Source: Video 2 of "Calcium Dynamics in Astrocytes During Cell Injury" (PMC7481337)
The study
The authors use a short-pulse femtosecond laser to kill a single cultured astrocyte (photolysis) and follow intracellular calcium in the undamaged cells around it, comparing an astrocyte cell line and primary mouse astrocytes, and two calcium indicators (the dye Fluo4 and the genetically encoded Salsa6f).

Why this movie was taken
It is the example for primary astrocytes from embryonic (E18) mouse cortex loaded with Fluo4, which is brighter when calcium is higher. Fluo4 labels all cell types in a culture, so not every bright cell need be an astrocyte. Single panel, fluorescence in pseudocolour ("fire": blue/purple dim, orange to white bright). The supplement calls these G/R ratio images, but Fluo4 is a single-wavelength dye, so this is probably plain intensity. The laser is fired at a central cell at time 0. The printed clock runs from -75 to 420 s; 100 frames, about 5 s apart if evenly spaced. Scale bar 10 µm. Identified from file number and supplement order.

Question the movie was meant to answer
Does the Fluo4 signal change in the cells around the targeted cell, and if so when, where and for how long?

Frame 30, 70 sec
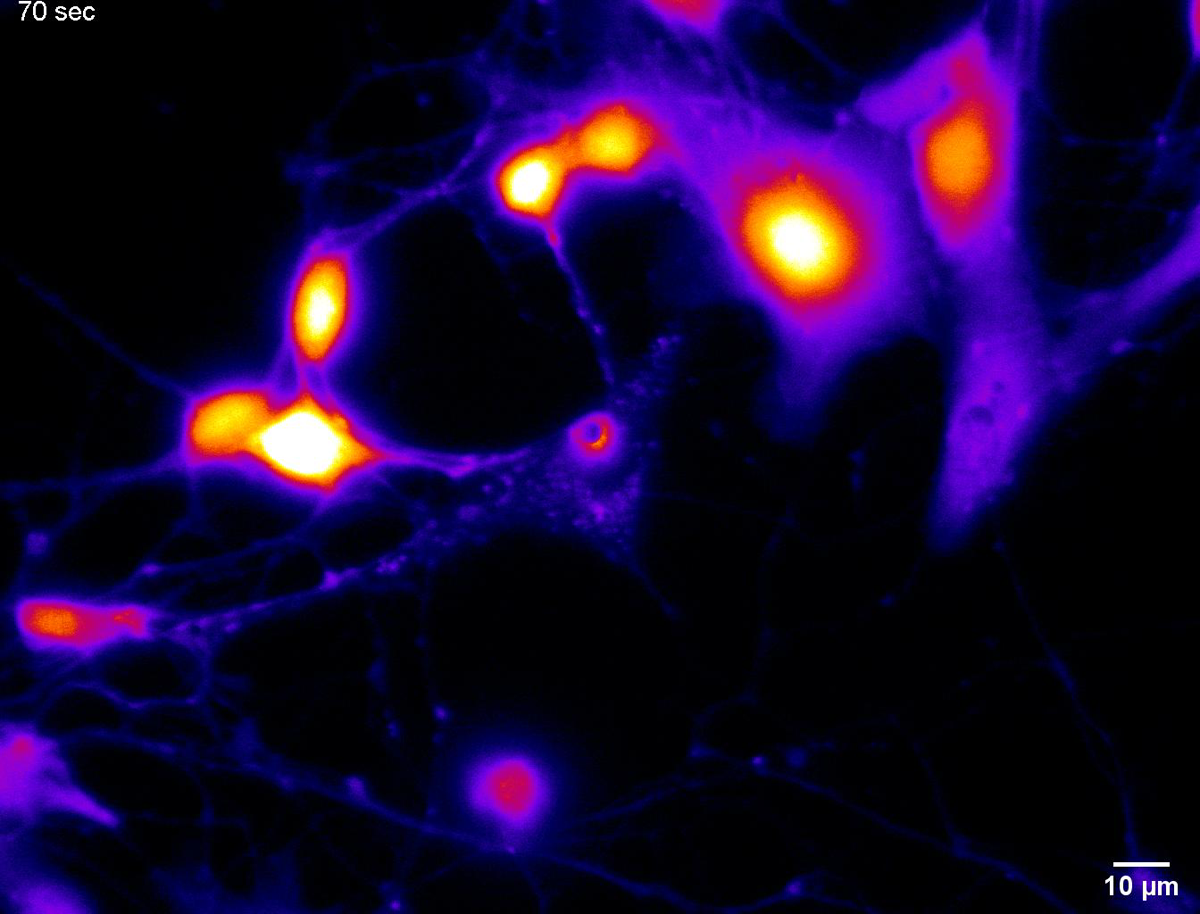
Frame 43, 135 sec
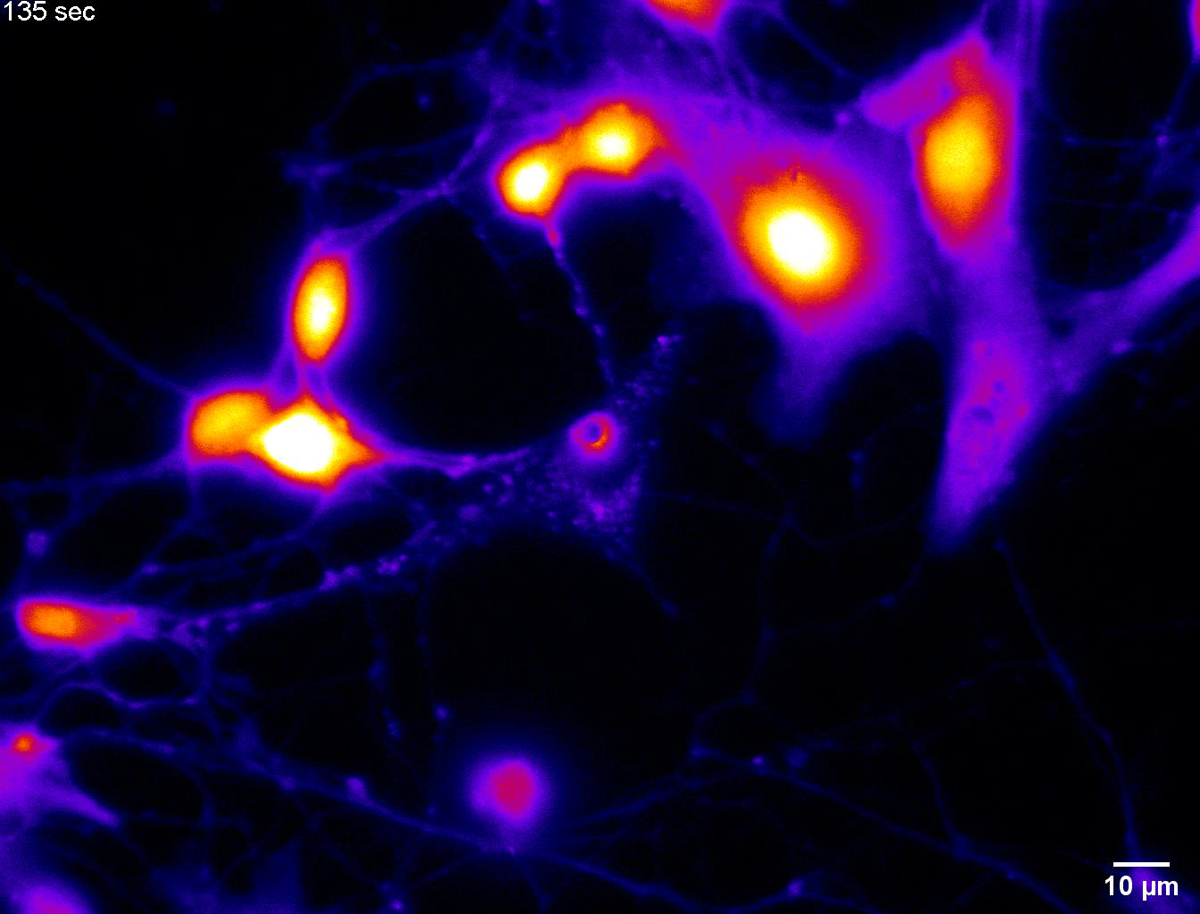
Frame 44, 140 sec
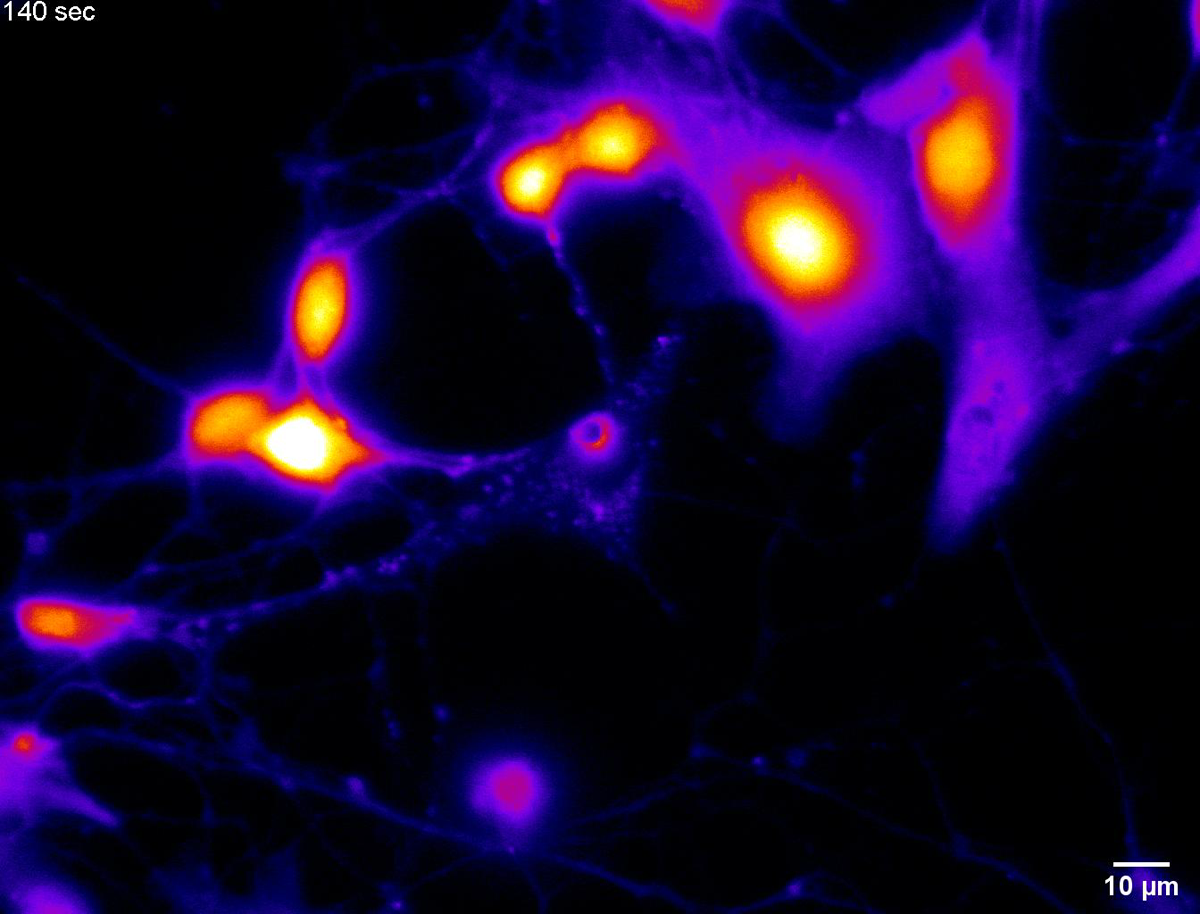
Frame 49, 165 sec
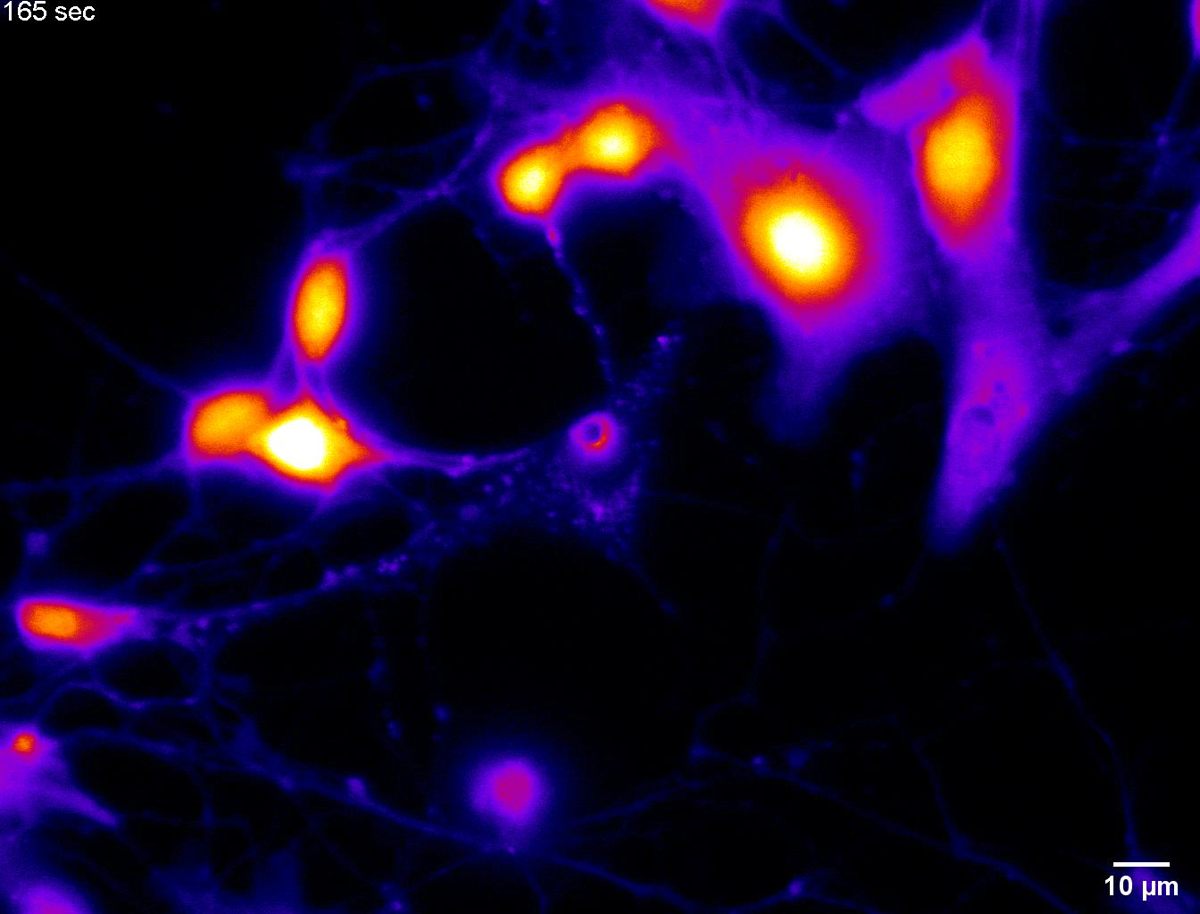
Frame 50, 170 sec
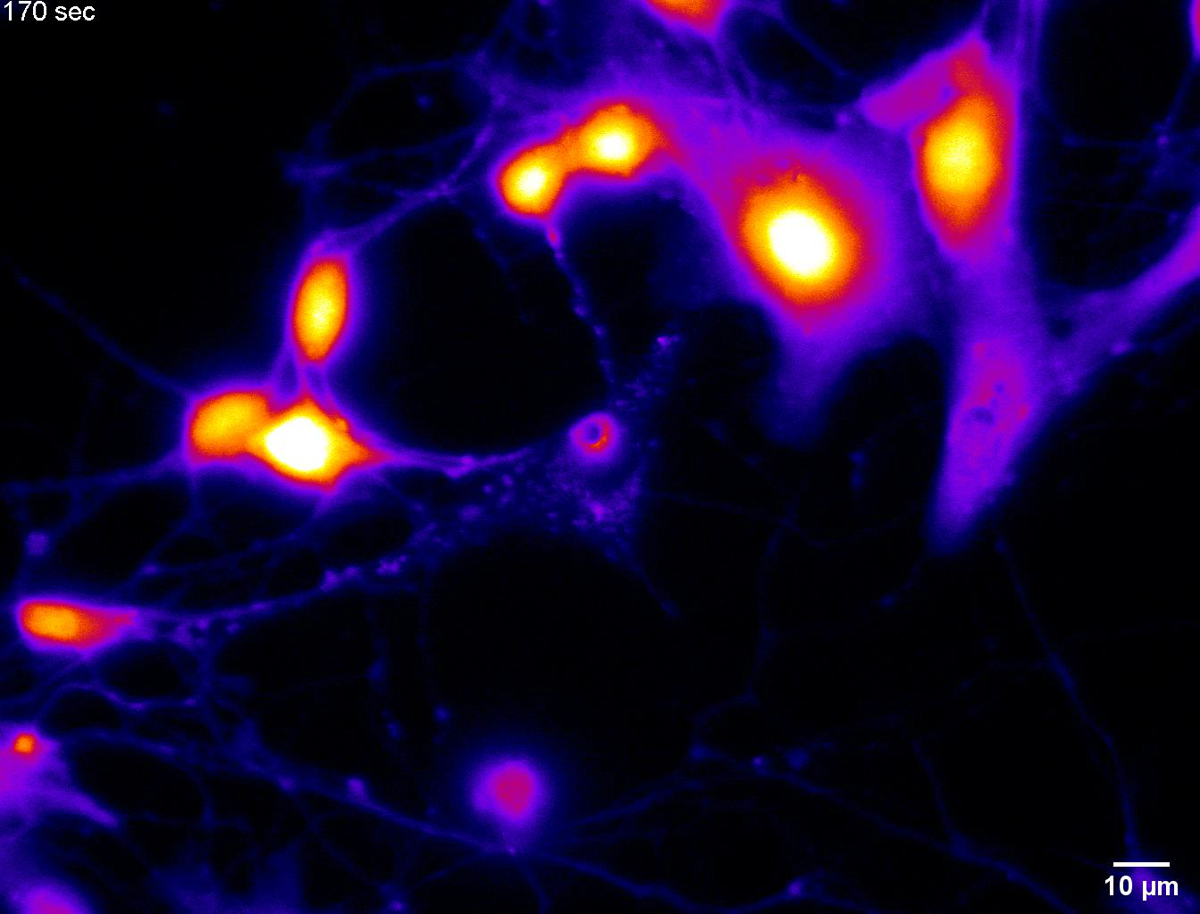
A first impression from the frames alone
Selective, staggered and unfinished second calcium rise in flat cells. Seen: after partial recovery, the elongated cell's upper body rises from about 45 s and other flat cells later, in thick and thin regions, to the end of the movie, while the paired small cells fade and the round cell levels off. Established: ATP responses in human astrocytes can have a sustained phase needing store-operated-like entry. Inference: entry or store leak exceeds pumping for minutes, perhaps by cell type. Light or dye stress is an alternative, and this movie has no unshot control.

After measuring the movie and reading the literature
Flat cells brighten again after neighbour's death
After a laser killed one cell, the calcium dye in six of seven flat neighbouring cells dropped from its first flash and then climbed again until the recording ended, while five of six small or round cells did not climb; the cause is untested, and the paper's own graph already shows the start of this climb.

The limits come first. This is one field with a single-wavelength dye, without an unshot recording or a cell-type stain. No test here can show that the laser shot caused the second rise, or that calcium entry drives it.

What is seen: after the first flash, six of seven flat cells dim and then brighten until the movie ends at 420 s; 14 of 16 flat regions have a positive late slope. The exception is the left flattened cell, which plateaus. Of six small or round cells one turns up late; the dead cell keeps fading. Typical climbs from the minimum are 1.5 to 1.8 times; the weakest is 1.13. Focus, position and background are stable.

The first reader needs correcting. The whole field dims abruptly at 70-85 and 140-165 s, misleading the eye. Onsets are staggered, but they depend on how long the first spike lasts; four flat regions later climb at 7.5-10.4 % per minute, though the elongated cell's lower body is much slower and the top-edge cell irregular. The round and oval cells were fading before the shot, so their fall is not a response.

Was it the injury? Early baselines were level or falling in most of the climbing regions, arguing against steady dye loading or lamp drift. Up to the shot, however, only three flat cells had regions staying within about 7 % of baseline; nuclei, the top-edge cell and the left cell were rising, and the large cell had a spontaneous rise, leaving it only about 1.2 times above its immediate pre-shot level. In the paper's Fig. 2D, none of four control cells climbs after a shot into empty space, while most networked and isolated cells do; but two isolated cells were rising beforehand. In the Ast1 movie no region of 14 climbs. I put an injury-related calcium elevation at about 50 %, light or dye stress at 28 %, dye loading at 14 %. Store-operated entry is a lead from other astrocyte work, not a result.

The source partly has this already. Fig. 2D seems to plot this recording to 230 s, with the same dimming notches and a climb, and the text describes slowly increasing signal, mainly in isolated cells. The caption's return to baseline by 2 min holds roughly for some cells at that moment, but all six climbing cells are above baseline at 225 s. What remains is small: connected flat cells also climb, and were still climbing at 420 s. Figs 4-12 and the two supplementary images were not viewed.

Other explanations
1) Cumulative light/dye stress or drift in calcium control, independent of the shot: about 0.28. For: similar rate in several regions, no clear distance order, still rising at 420 s, pre-shot rises in several ROIs. Against: flat pre-shot sheets in 3 cells, 0 of 4 plotted controls climbing, Ast1 0 of 14 (different cell type). A delayed-onset stress is not excluded by a 75 s baseline.
2) Continuing dye loading or ester cleavage: about 0.14. For: Methods state 30 min Fluo4/probenecid before imaging and mention no later wash; pre-shot nuclear rises. Against: flat pre-shot sheets; 0 of 4 controls; small cells fall. Uptake of dye from the killed cell is unlikely (inference).
3) Illumination, display, focus, drift or thickness: about 0.04. Steps at 70-85 and 140-165 s are real but cannot give a continuous cell-dependent rise; focus, drift and width stable.
4) Slow spontaneous network activity unrelated to injury: about 0.04. The large and bottom-left cells were active before the shot; simultaneous long ramps in six cells fit poorly.

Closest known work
Nearest: PMC7481337 (source, opened): probably the same recording; plots and mentions the slow rise, mainly for isolated cells, to 230 s. Left as new: 6 of 7 flat cells still climbing at 420 s in this one field.
PMC5640625 (opened): mechanically stimulated astrocytes; persistent increases for minutes near the stimulated cell, abolished without external calcium or by IP3-release inhibitors. Differs: ratiometric, proximal, a prolonged first response rather than a second climb.
PMC5601250 (opened): ATP on human fetal astrocytes; sustained phase needs entry. Differs: bath agonist.
PMC9364045 (opened): same group, Ast1 photolysis; ER-dependent transient, loss of spontaneous activity; no late climb in passages read.
PMC7771078 (opened): laser killing in cardiac co-cultures; sustained in myocytes, transient in fibroblasts; no second climb in passages read.
PMC4861979 (opened): blast, prolonged kinetics in human astrocytes.
PMC5585307 (abstract only): store-operated entry in white-matter glia.

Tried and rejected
Global brightening: rejected (background, dead cell, round cell do not rise). Focus or drift: rejected. Swelling: width unchanged at one section only. Display steps as cause: real but brief. Wave outward from the killed cell: no clear distance order, by inspection. One common rate for all flat cells: not upheld (lower body, top edge and left flattened cell differ). Repeat in the Ast1 movie: 0 of 14, by a measurement that does find that movie's spikes and humps. Ten or fewer searches gave no direct match for a delayed second astrocyte rise; closed papers not searchable.

